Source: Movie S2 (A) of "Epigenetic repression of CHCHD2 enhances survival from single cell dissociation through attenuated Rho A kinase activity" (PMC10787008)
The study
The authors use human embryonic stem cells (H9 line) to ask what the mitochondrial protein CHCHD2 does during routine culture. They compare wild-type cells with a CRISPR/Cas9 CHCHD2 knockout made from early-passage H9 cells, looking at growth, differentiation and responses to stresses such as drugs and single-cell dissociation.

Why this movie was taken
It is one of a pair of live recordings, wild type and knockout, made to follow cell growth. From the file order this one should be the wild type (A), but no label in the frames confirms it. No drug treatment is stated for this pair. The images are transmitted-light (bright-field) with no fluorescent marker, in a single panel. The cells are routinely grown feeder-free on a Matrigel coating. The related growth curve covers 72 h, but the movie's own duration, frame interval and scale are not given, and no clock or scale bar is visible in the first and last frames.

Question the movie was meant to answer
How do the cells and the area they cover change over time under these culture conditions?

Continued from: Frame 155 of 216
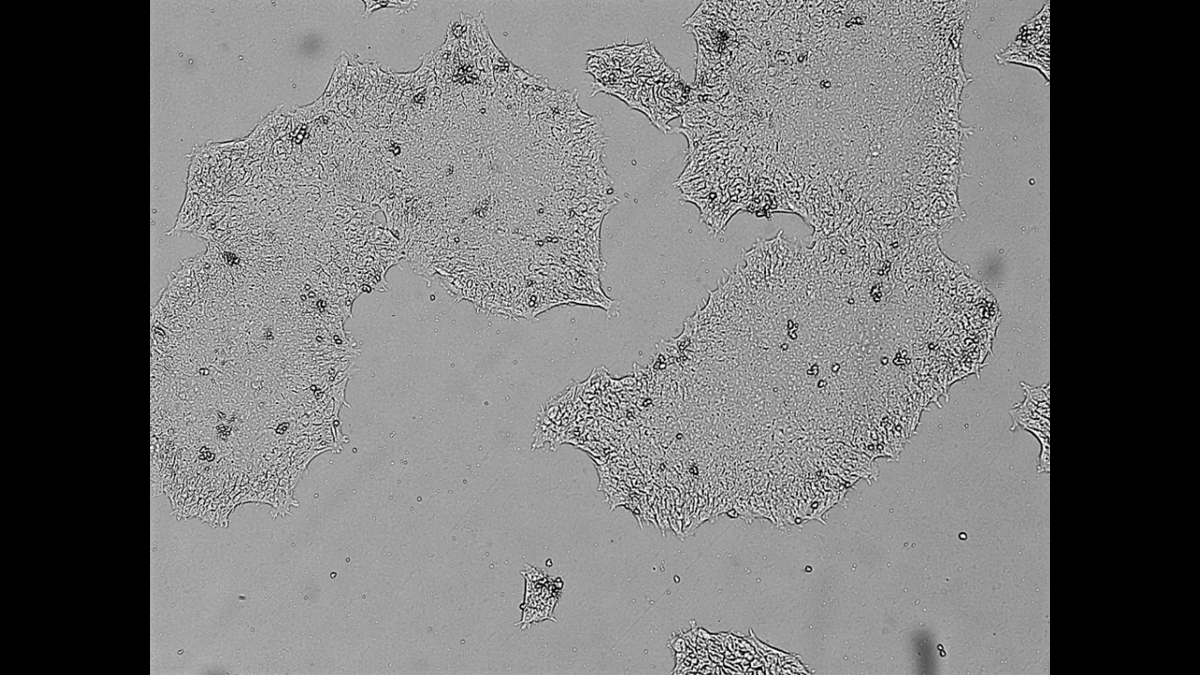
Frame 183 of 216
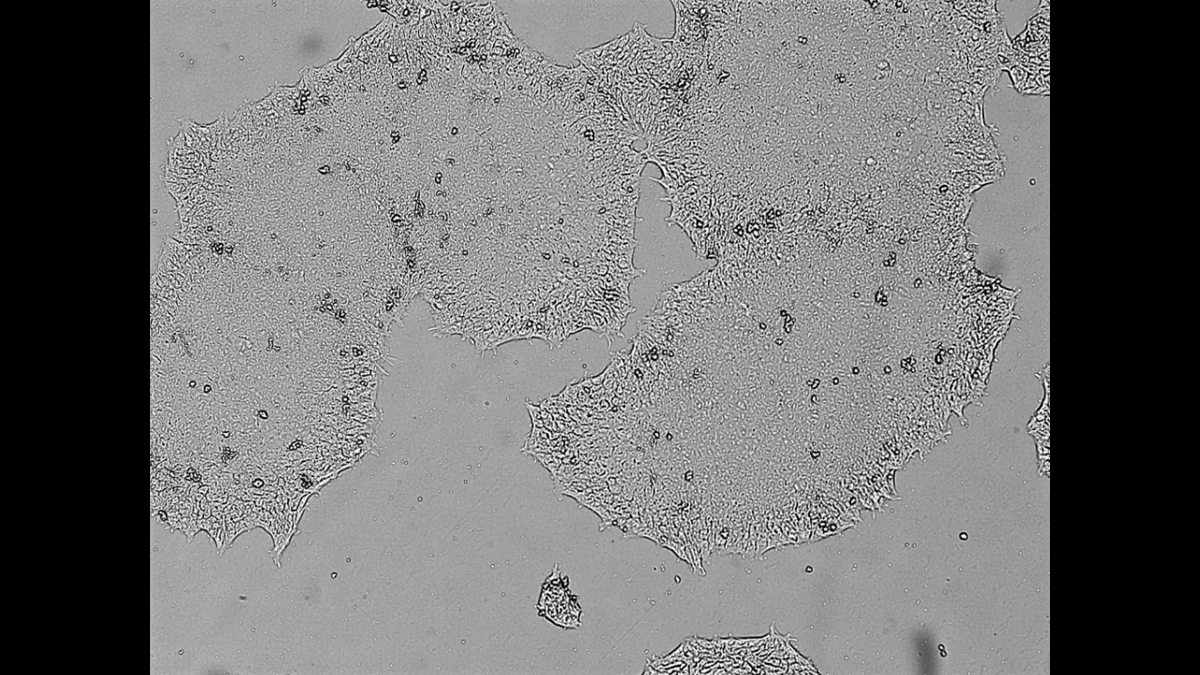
Fusion has joined nearly all the large colonies into one network. The C-shaped sheet first meets the former upper cluster, now part of the largest colony, through a narrow contact, which then broadens into a neck of elongated cells fanning around a small residual hole. That alignment probably reflects tension and crawling across new junctions. The sheet also merges with a colony at the upper edge, and the largest colony contacts one beside it.

Older gaps finish closing: the hole between the C-shaped sheet and the band disappears first, then the arc between the largest colony and the chain seals. Dark round bodies line both seams, probably dying cells extruded by compression or older debris gathered as the edges met. Fine-textured centres expand, supporting the idea that rim cells settle once enclosed.

Outer margins still gain matrix behind spiky protrusions, while the sheet and chain nearly enclose a bare pocket. The isolated lower cluster narrows, then compacts again, without clear growth.

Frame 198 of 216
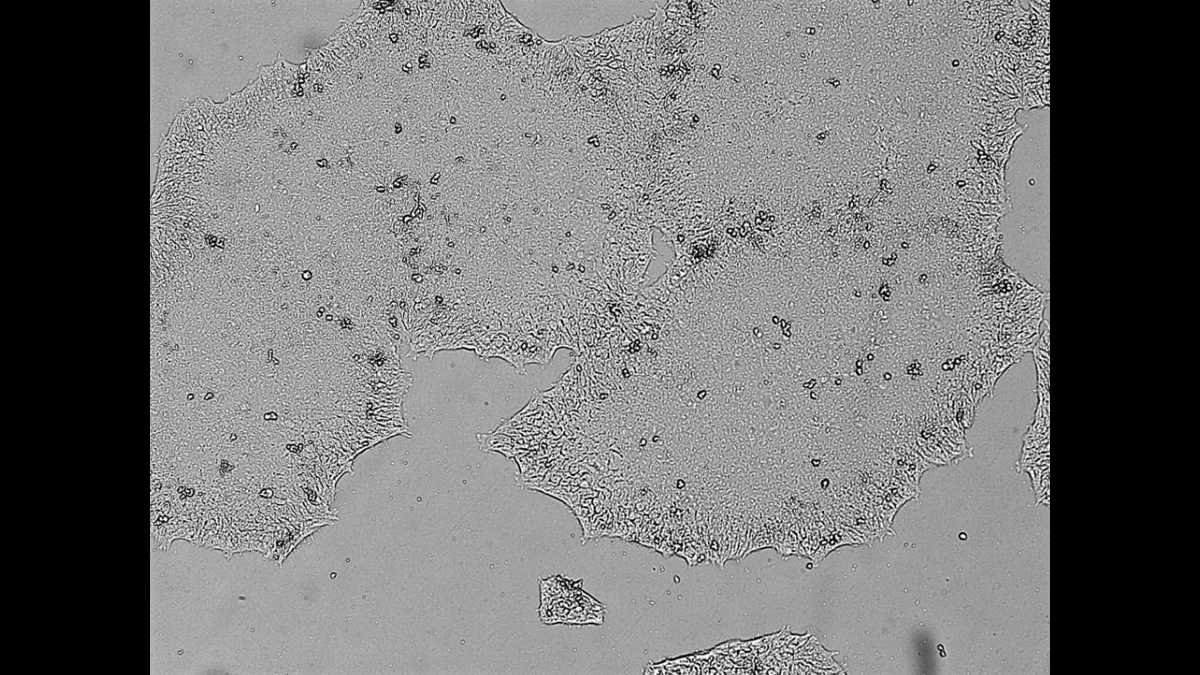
The network is turning into a nearly continuous epithelium as facing rims zip together. Around the pocket that was almost enclosed, the C-shaped sheet and the chain fuse across its mouth while cells fill its upper end, leaving a small slit; the older hole above it is gone. Elongated cells fan out from the new seam, probably under tension as they crawl in and build junctions. The slit's edge is partly spiky rather than a smooth ring, so protrusion probably helps close it along with edge contraction.

Outer margins also advance: the left colony and chain narrow the inlet between them from both sides, and the concave upper edge fills. The largest colony broadens its join with its neighbour, while the chain's outer corner reaches the colony beside it, though a true junction is unclear.

The isolated lower cluster spreads again into a four-cornered patch, now clearly larger, so its compaction was reversible. Spreading and division remain inseparable here.

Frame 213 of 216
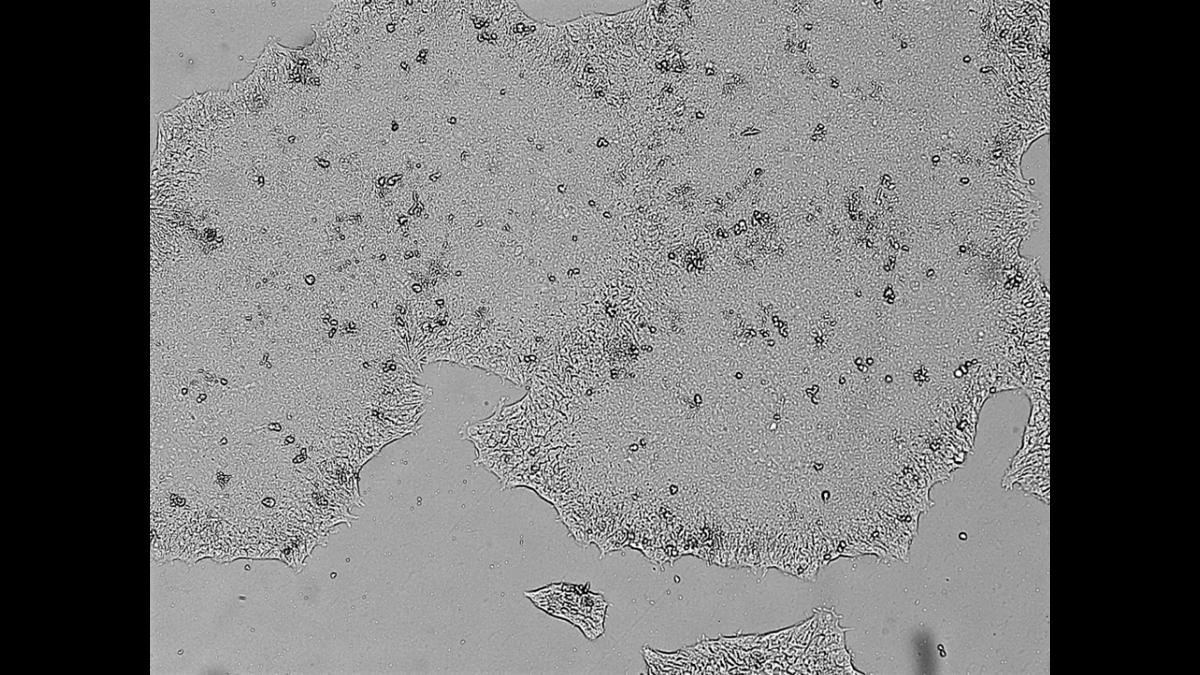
The separate colonies have become one nearly continuous epithelium. The last slit between the C-shaped sheet and the chain closes, leaving a seam of coarse, elongated cells and round bodies. The chain's contact with the colony beside it, uncertain before, is now a broad cellular join with a smooth, probably tensioned arc beneath it. The bare bay above shrinks, and the left colony and chain advance on each other across the inlet.

Inside the sheet, small patches of sharply outlined cells appear in the fine-textured centres, some arranged like rosettes around dark bodies. Neighbours probably contract around dying cells to extrude them, perhaps as crowding rises, though mitotic rounding or settled debris could explain some bodies. Outer margins still spread, so the sheet is not yet confined everywhere.

The isolated cluster draws out a tapered corner and gains about a tenth in area, so it too is still spreading or growing. The cells now cover nearly four-fifths of the field, some six to eight times the area at the start, by spreading, fusion, entry from outside and an unresolved share of division, so it is not a direct cell count.

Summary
Human embryonic stem cells grow as cohesive epithelial colonies, in which edge protrusion gains matrix, junctions hold neighbours together and contractile tension shapes free margins. No clock is visible, so times are frame numbers. At frame 1, about a dozen attached colonies cover little of the matrix, several stretched between anchored corners. By frames 19–33 they broaden and flatten. By frame 55 they fuse into C-shaped and chain-like sheets with spiky corners and smooth, concave, probably tensioned edges. Through frames 73–100, edges alternately retract and advance, while a small motile cluster joins the chain. By frames 118–155, large colonies link up and develop fine-textured centres within coarser rims, though this texture is reversible. By frames 183–213, holes and slits close, leaving a nearly continuous epithelium with more round bodies, probably dying cells. Outer margins still advance, and one small cluster remains isolated although it too has grown about fourfold. Division probably supplies much of the added tissue but was not resolved directly.

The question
Covered area rises from about 10% of the field at frame 1 to 23% at 55, 34% at 100, 53% at 155 and 79% at 213. It has two phases: coverage doubles within about 30 frames (roughly 10–40) as colonies flatten, then takes about 90 frames per doubling as broad sheets advance and merge. Debris stays fixed, so field drift does not explain this, but some colonies enter from outside. The file holds only 34 distinct images, each repeated: for 4–5 frames until frame 118, then mostly 11–15. Growth per frame stays steady across that change while growth per image jumps, so the later images are probably further apart in time, and sudden late closures should not be read as bursts. The movie answers how coverage changes, but only partly how cells multiply: individual divisions and deaths are not resolved, and time and scale are missing. The paired recording, the knockout by file order, rises from about 13% to 82%, also with fast early spreading then steady advance. One field each, with different starting colonies, cannot rank the two genotypes, and identity rests on file order.

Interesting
First, the large sheets repeatedly form fine-textured centres and coarse rims, and rim cells lose their coarse look once seams close (frames 141–213). Loose debris stays equally sharp throughout, so focus drift is an unlikely cause. A free edge may set cell tension and packing: in other human pluripotent colonies, actin bundles and phospho-myosin are enriched at the edge (PMC10064534), where a contractile actin fence links large adhesions (PMC6802214). I am confident of the pattern, moderately of the cause; imaging E-cadherin, phospho-myosin and cell height, then cutting a new edge, would test it.

Second, small clusters turn, elongate and re-spread, and one joins the chain by frame 100. The one that stays isolated gains area early, shrinks by about a quarter to a third between about frames 84 and 135, then grows again. Motility may help small groups reach safer, larger colonies; in dissociated human embryonic stem cells, contact improves survival and division (PMC4110749). The movement is clear, the benefit here speculative. Tracking cluster size, speed and survival, with mild ROCK or Rac inhibition, would test it.

Third, round bodies multiply in the sheet and at seams, some within rosette-like patches (frame 213). Some clumps persist across many images, which argues against mitosis, and similar dark bodies appear in the paper's recording of drug-induced death. From frame 100 to 213 their number rises between about 2.5- and 5-fold, depending on how they are counted, while the sheet itself grows about 2.3-fold, so density rises little to about twofold. Crowding may drive extrusion of dying cells, but confidence is low. Live caspase and nuclear reporters at several seeding densities would separate these.

